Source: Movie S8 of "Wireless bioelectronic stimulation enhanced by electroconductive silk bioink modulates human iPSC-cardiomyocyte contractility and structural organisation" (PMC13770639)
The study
The authors make a printable, electrically conductive hydrogel from silk fibroin and the conducting polymer PEDOT:PSS. They seed human iPSC-derived cardiomyocytes (SFCi55 line) on its surface and test wireless electrical stimulation (WES), delivered from a copper electrode beneath the dish without touching medium or cells.

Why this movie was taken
It is one of four day-8 bright-field films, covering two hydrogel formulations with or without WES, used for motion analysis with MUSCLEMOTION. The printed label reads "SF6PP26 + no WES": 6 wt% silk, 0.26 wt% PEDOT:PSS (the higher of two doses), unstimulated control. Single panel, 4X, no fluorescent marker. The prepared ink is described as dark blue/black, but no structure in the frames is labelled. "VEED" is a watermark whose position changes. Recordings were acquired at 15 frames per second; playback speed is not stated, and no clock or scale bar is visible in the frames supplied.

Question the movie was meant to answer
Is there any contractile motion in this unstimulated culture, and if so where, how often and how regularly?

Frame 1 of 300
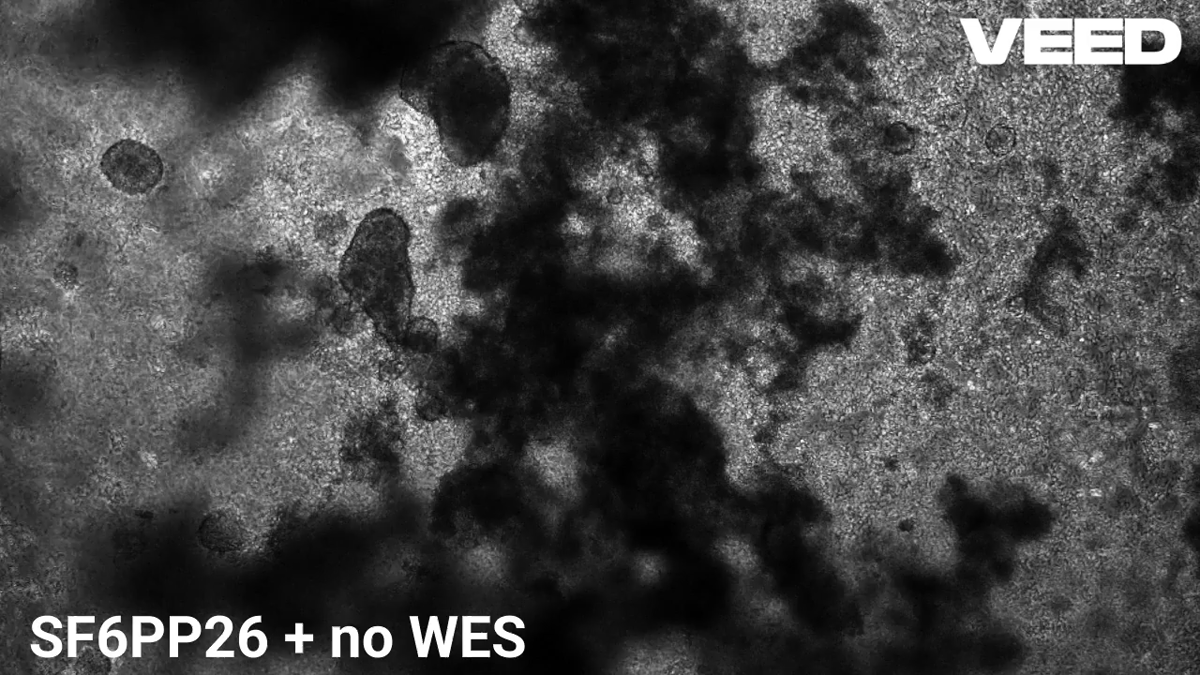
Human iPSC-derived cardiomyocytes are sitting on a silk gel made conductive by PEDOT:PSS, and this unstimulated control asks whether they beat on their own. Such cells typically remain immature and keep their own pacemaking: membrane currents and calcium cycling drive spontaneous depolarisation, calcium entry triggers further release from the sarcoplasmic reticulum, and sarcomeres shorten. Gap junctions spread the beat among touching cells, so separate clusters can keep separate rhythms. A conductive substrate might help couple them, but that needs testing, and with no WES any rhythm here would have to arise within the culture.

At day 8, many of the cells have probably gathered into compact aggregates: several sharply outlined, round to elongated bodies stand apart, one nearly spherical and others larger and lobed. Rounding like this would fit cells holding to each other more strongly than to the gel, though gel fragments are not excluded. The ragged, opaque masses are probably PEDOT:PSS-rich material, given the dark ink, but could hide cells; their varying focus suggests an uneven, thick surface. The grainy areas between could be gel texture or a cell layer. One frame cannot show beating, so the aggregate edges and their surroundings are the places to watch for repeated shortening.

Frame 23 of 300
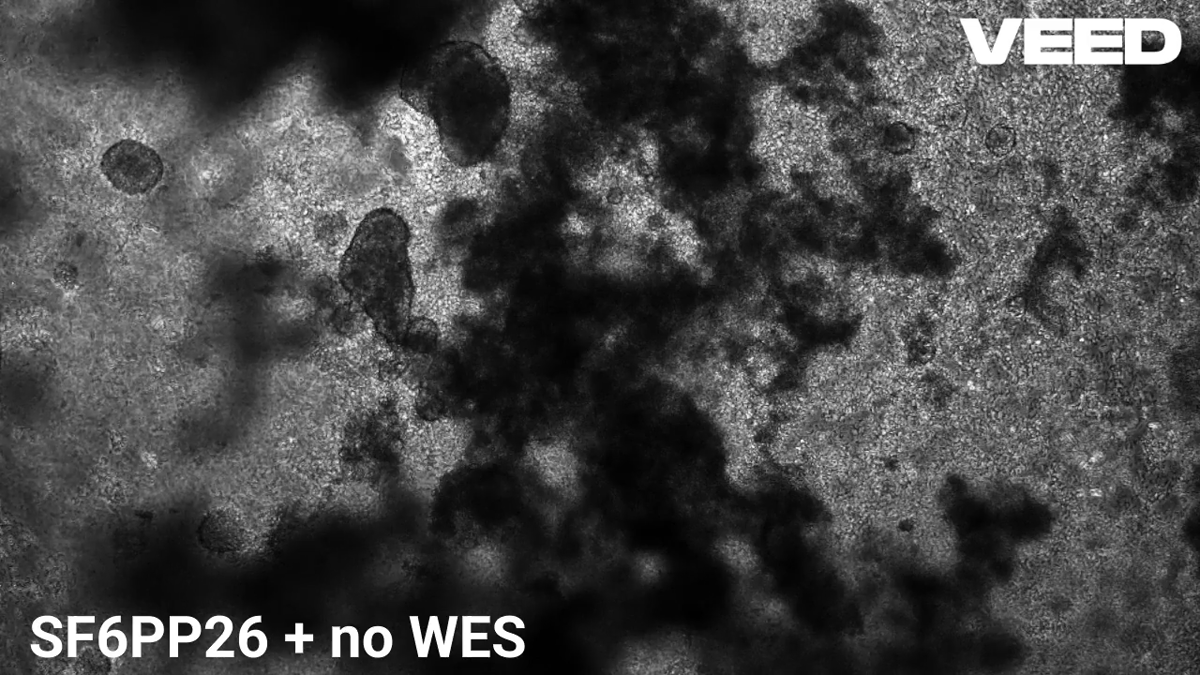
The near-spherical body contracts once in this interval: at about frames 14 to 19 its rim and granular interior shift very slightly, and they are settling back by frame 23. A brief shift followed by recoil is what a cardiomyocyte aggregate does when released calcium shortens its sarcomeres and is then cleared, so this body is probably living muscle rather than a gel fragment. With no WES, the drive must come from the culture, most likely its own pacemaker currents and calcium cycling.

It is not alone. One of the small round bodies in the grainy field beyond the opaque masses twitches at about the same time, and a half-buried round body at the edge of the opaque material is recoiling in the first frames, so its beat began before the film. The elongated body only settles a little and then rests. The movements are tiny, well below the width of the outlines.

The film holds each recorded image for four or five frames, so at 15 images per second this interval covers only about 0.3 seconds.

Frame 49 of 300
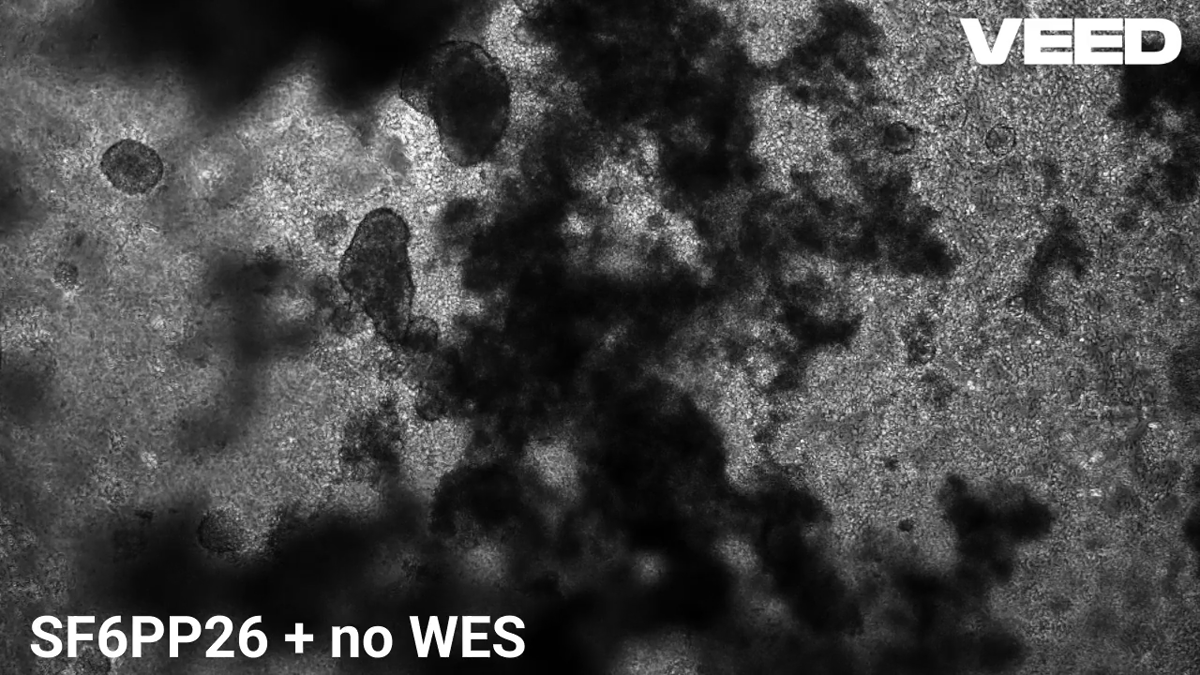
The elongated body rests for most of this interval and then begins to contract at its very end. By frame 49 its narrow end and the small attached lobe have started to draw toward the main body, within a single recorded image, as expected when depolarisation triggers calcium release across coupled cells almost at once. The near-spherical body stays relaxed after its own beat, so the two are not sharing one impulse.

Other places beat in between. The second small round body beyond the opaque masses makes a weak twitch near frame 36, and the flank of the large lobed body moves weakly and more slowly around frame 40. Several aggregates therefore seem to pace themselves, at different moments.

At 15 recorded images per second this interval lasts about 0.4 seconds, too short to give any of them a rate.

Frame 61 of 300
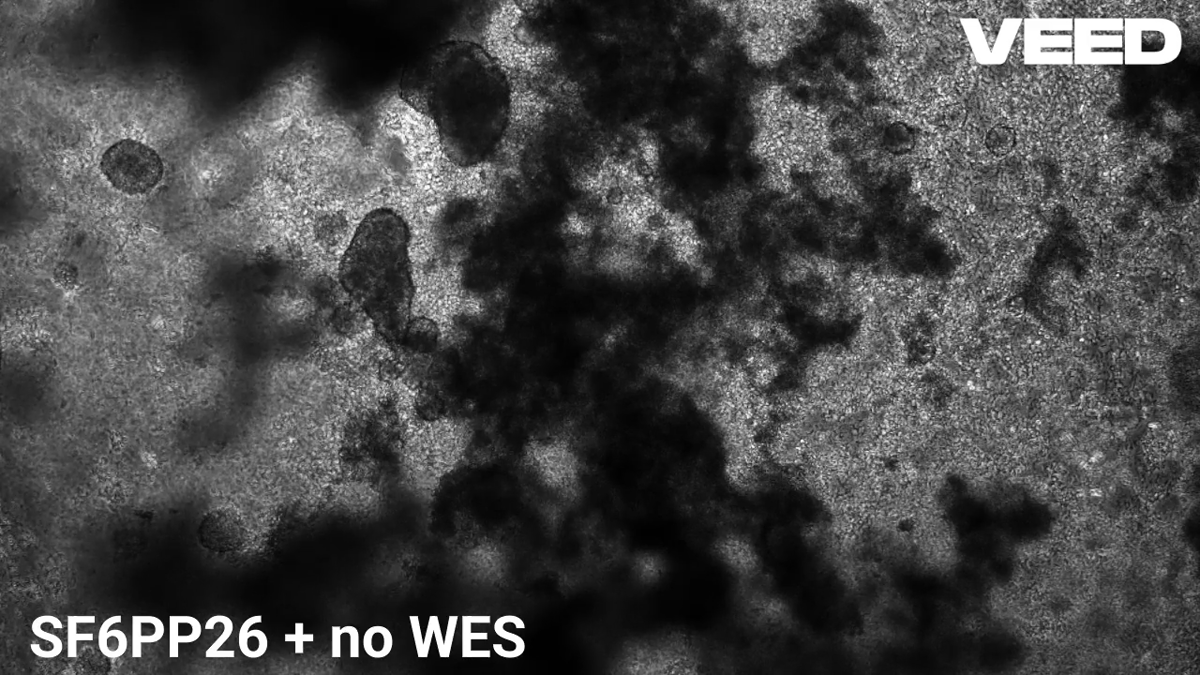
The elongated body completes most of a beat: it is shortest at about frames 53 to 57 and has nearly relaxed by frame 61. Its narrow end, the attached lobe and the grainy surface just below are pulled toward the body's middle while the opposite end moves slightly the other way, so the whole body shortens by roughly 1% of its length. Opposed movement of two ends, with recoil, fits active muscle and cannot be explained by stage drift. The pulled surface shows that the aggregate grips what lies beneath it.

The half-buried round body contracts too, peaking at about frame 61, one recorded image after the elongated one, or about 0.07 seconds. A delayed follower could mean that excitation is passing between them, but one beat could coincide by chance. The near-spherical body does not take part, so this impulse does not reach the whole culture.

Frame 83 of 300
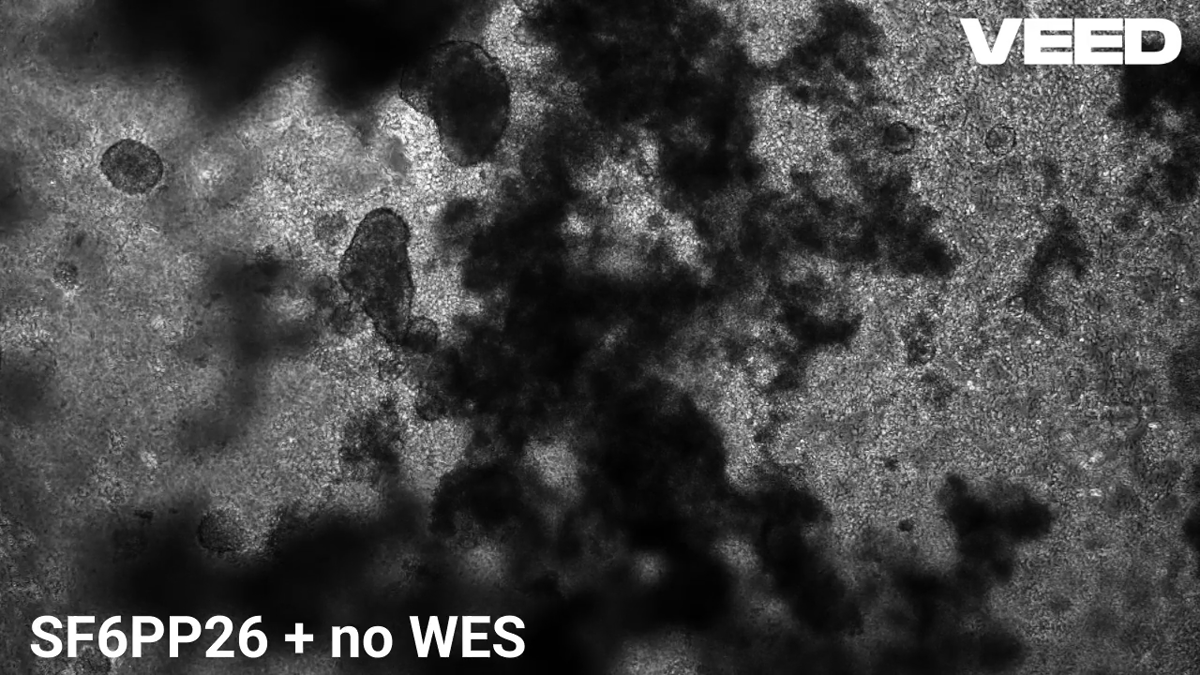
The elongated body finishes relaxing by about frame 66 and then rests, with its narrow end and lobe back where they began. Its whole beat, from first shortening to full recoil, takes four or five recorded images, or about 0.3 seconds at 15 per second. That speed fits a cardiomyocyte twitch, in which calcium is released quickly and pumped back somewhat more slowly.

The half-buried round body also relaxes, by about frame 70. Beyond the opaque masses, the small round body that twitched near frame 14 beats again near frame 66, about 0.8 seconds later, so it is repeating. The near-spherical body remains still, and its granular interior and finely bumpy rim fit packed cells between beats. The quiet later in this interval is therefore rest between contractions, not failure of the main bodies to pace.

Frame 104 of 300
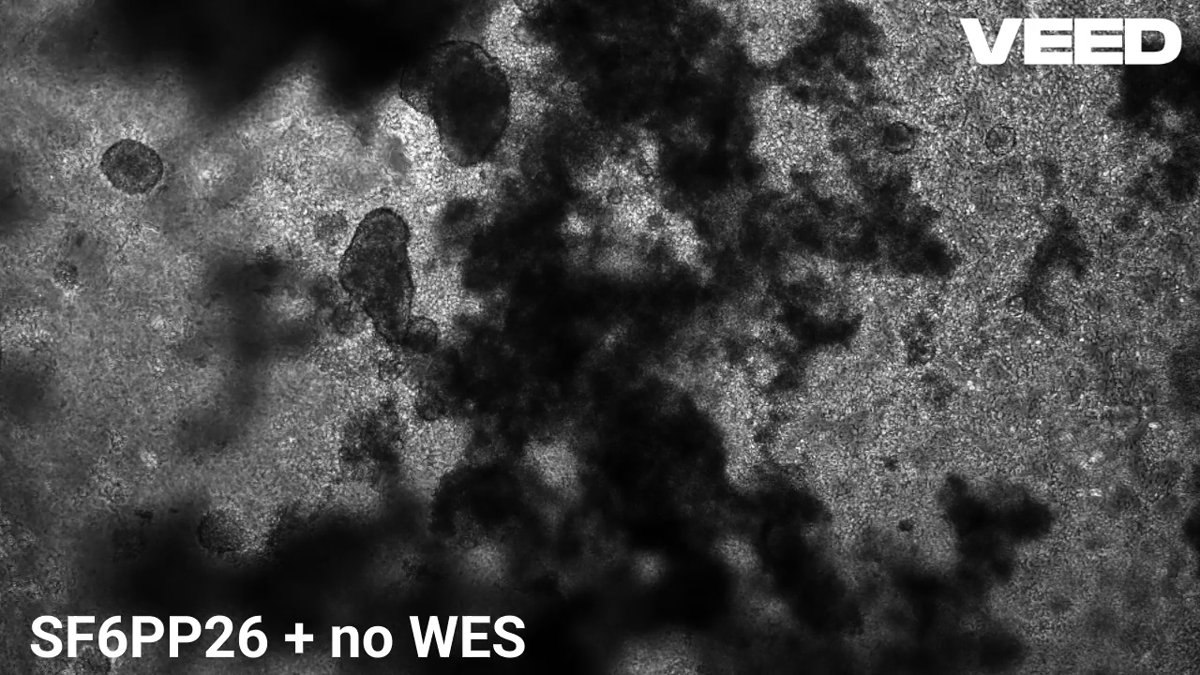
The near-spherical body beats a second time: its rim draws in slightly from about frame 91, stays displaced to about frame 103, and has relaxed by frame 104. This comes about 1.3 seconds after its first beat at 15 recorded images per second. The elongated body stays relaxed throughout, which shows that the two keep separate rhythms rather than following one impulse through the gel.

The second small round body in the field beyond the opaque masses also twitches, near frame 96, and the flank of the large lobed body moves weakly near the end of the interval. Independent pacing is expected when aggregates are not joined by gap junctions: each reaches threshold on its own schedule. The film cannot show which currents set that schedule, but it shows that contraction without WES occurs at several places.

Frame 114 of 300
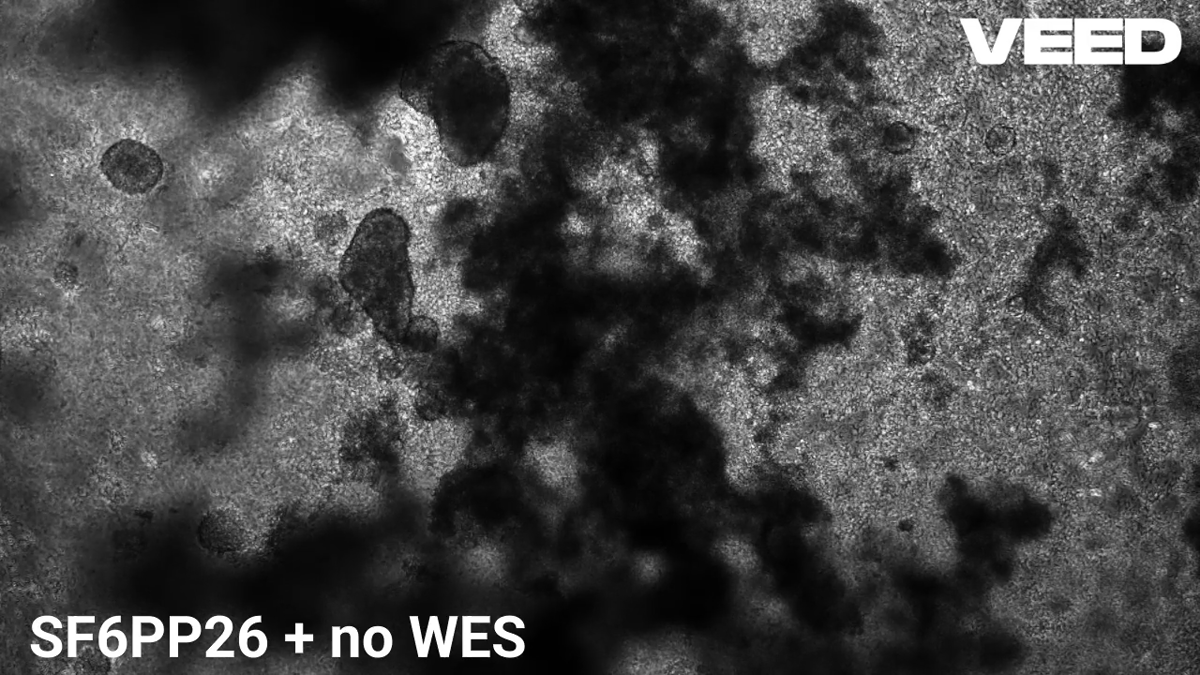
The elongated body begins its second contraction. Its narrow end, the attached lobe and the surface below are drawn toward its middle from about frame 109 and have reached full displacement by frame 114, with the same direction and nearly the same size as before. Onset comes 14 recorded images after the first onset, about 0.9 seconds at 15 per second. The repeat makes this a beat and not a shift in focus.

The strongest movement is at the narrow end, perhaps because that end is less firmly held, or because its surroundings yield more easily; the film does not separate these. The small granular body near the near-spherical one makes a weak movement at about the same time. The near-spherical body has already relaxed and does not follow, so calcium release and shortening here belong to a local rhythm.

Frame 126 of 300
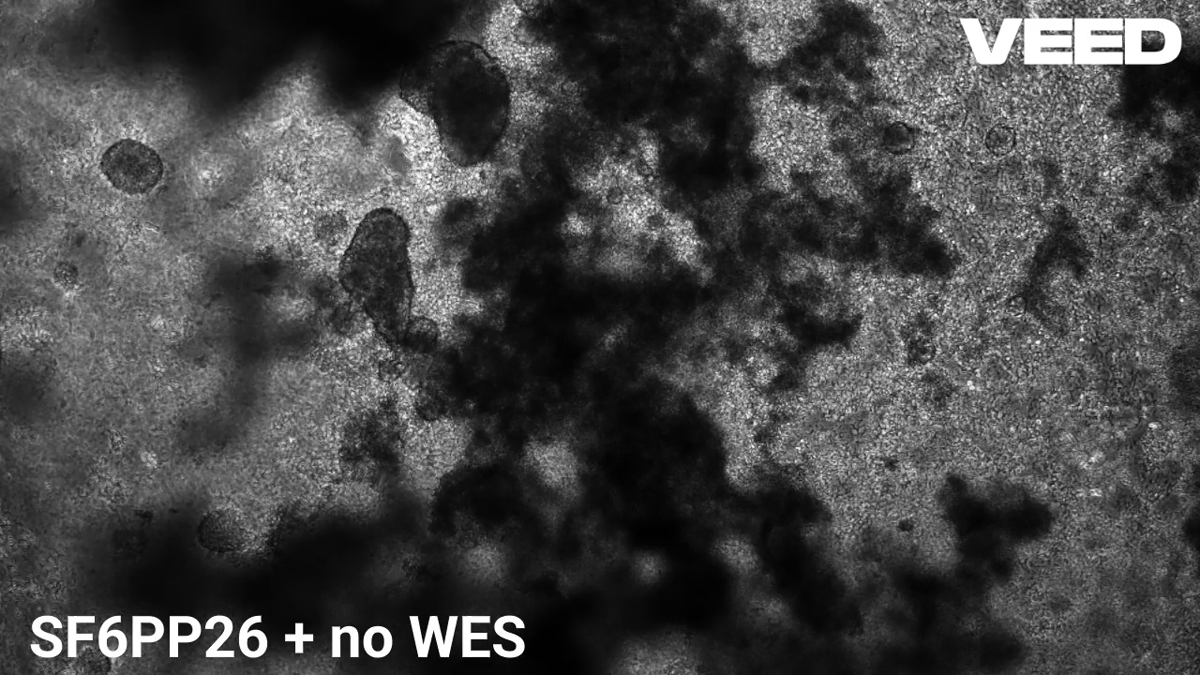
The elongated body relaxes from its second contraction. It stays shortened until about frame 117, and by frame 126 its narrow end and lobe have moved back and the pulled surface has recoiled with them. Shortening followed by full recoil again takes about 0.3 seconds, so this beat matches the first in course as well as size.

The half-buried round body contracts again as the elongated one begins to relax, peaking at about frames 117 to 121. It has now trailed the elongated body by about one recorded image on two beats, which makes a link between them more likely, although two aggregates with similar natural rates could stay in step this long by chance. One small round body beyond the opaque masses also twitches near frame 121. The near-spherical body stays at rest.

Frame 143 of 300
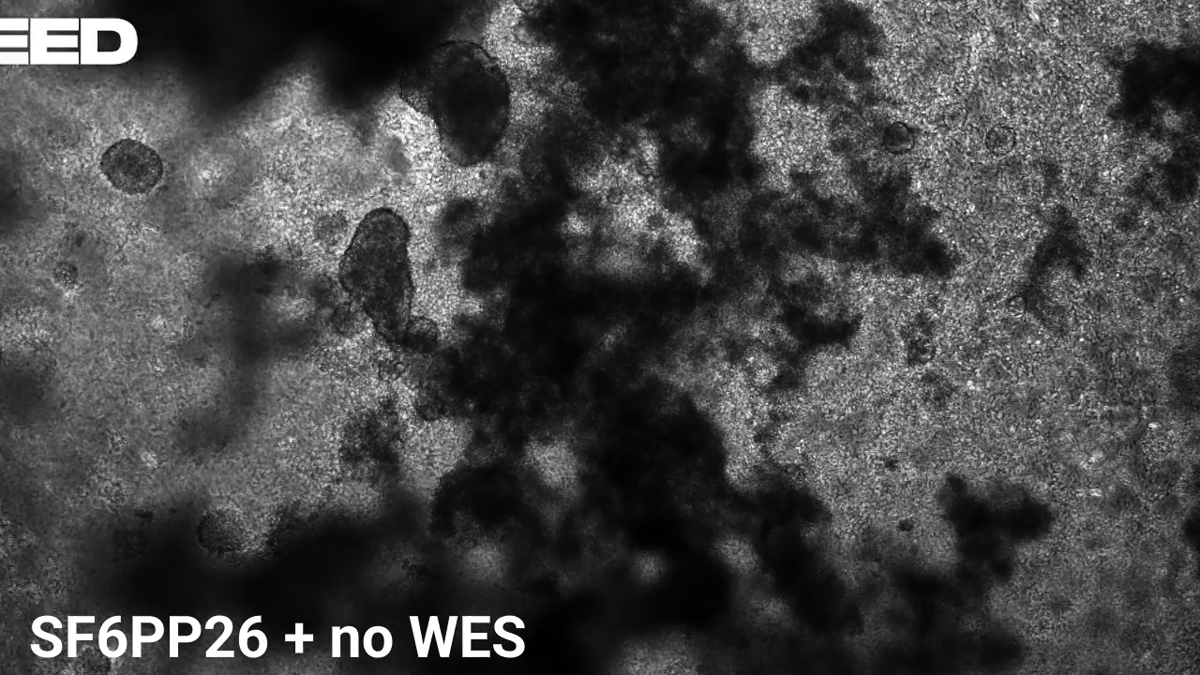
The main bodies rest between beats. The elongated body, its attached lobe and the half-buried round body hold their relaxed positions, and the near-spherical body is still. In the grainy field beyond the opaque masses, the two small round bodies, each of which has already twitched, are also between contractions.

This shared pause lasts about 0.3 seconds at 15 recorded images per second, which is shorter than the gap between beats already seen in the elongated body, so it needs no failure of pacing. During such a pause the cells would be clearing calcium and drifting back toward threshold, though this film reports neither. Only weak movement appears elsewhere, in a grainy patch near the far edge of the field and in a gap in the opaque material, both at about frame 134. The plain grain between bodies is not pulled, so there is no sign of a contracting sheet.

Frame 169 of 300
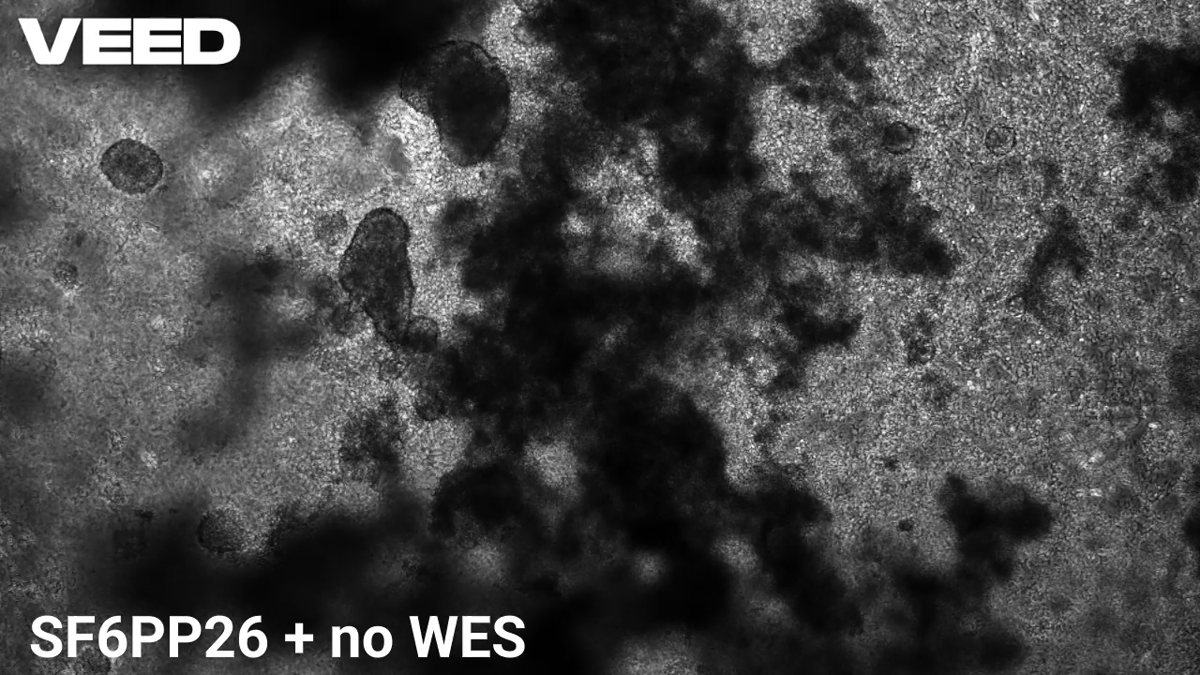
The elongated body rests for most of this interval and starts its third contraction at the very end: by frame 169 the narrow end and attached lobe are already moving toward its middle. The onset is again 14 recorded images after the previous one, about 0.9 seconds at 15 per second, so the body is now pacing regularly at a little over 60 beats per minute. Human iPSC-cardiomyocyte spheroids elsewhere beat spontaneously at 0.33 to 1.26 per second (PMC12900431), so this rate is ordinary for a body driven by its own cells.

The second small round body beyond the opaque masses twitches near frame 156, while the elongated body is still relaxed. The near-spherical body does not beat here; it has been quiet for about one second, longer than one cycle of the elongated body, so its own pacing is slower.

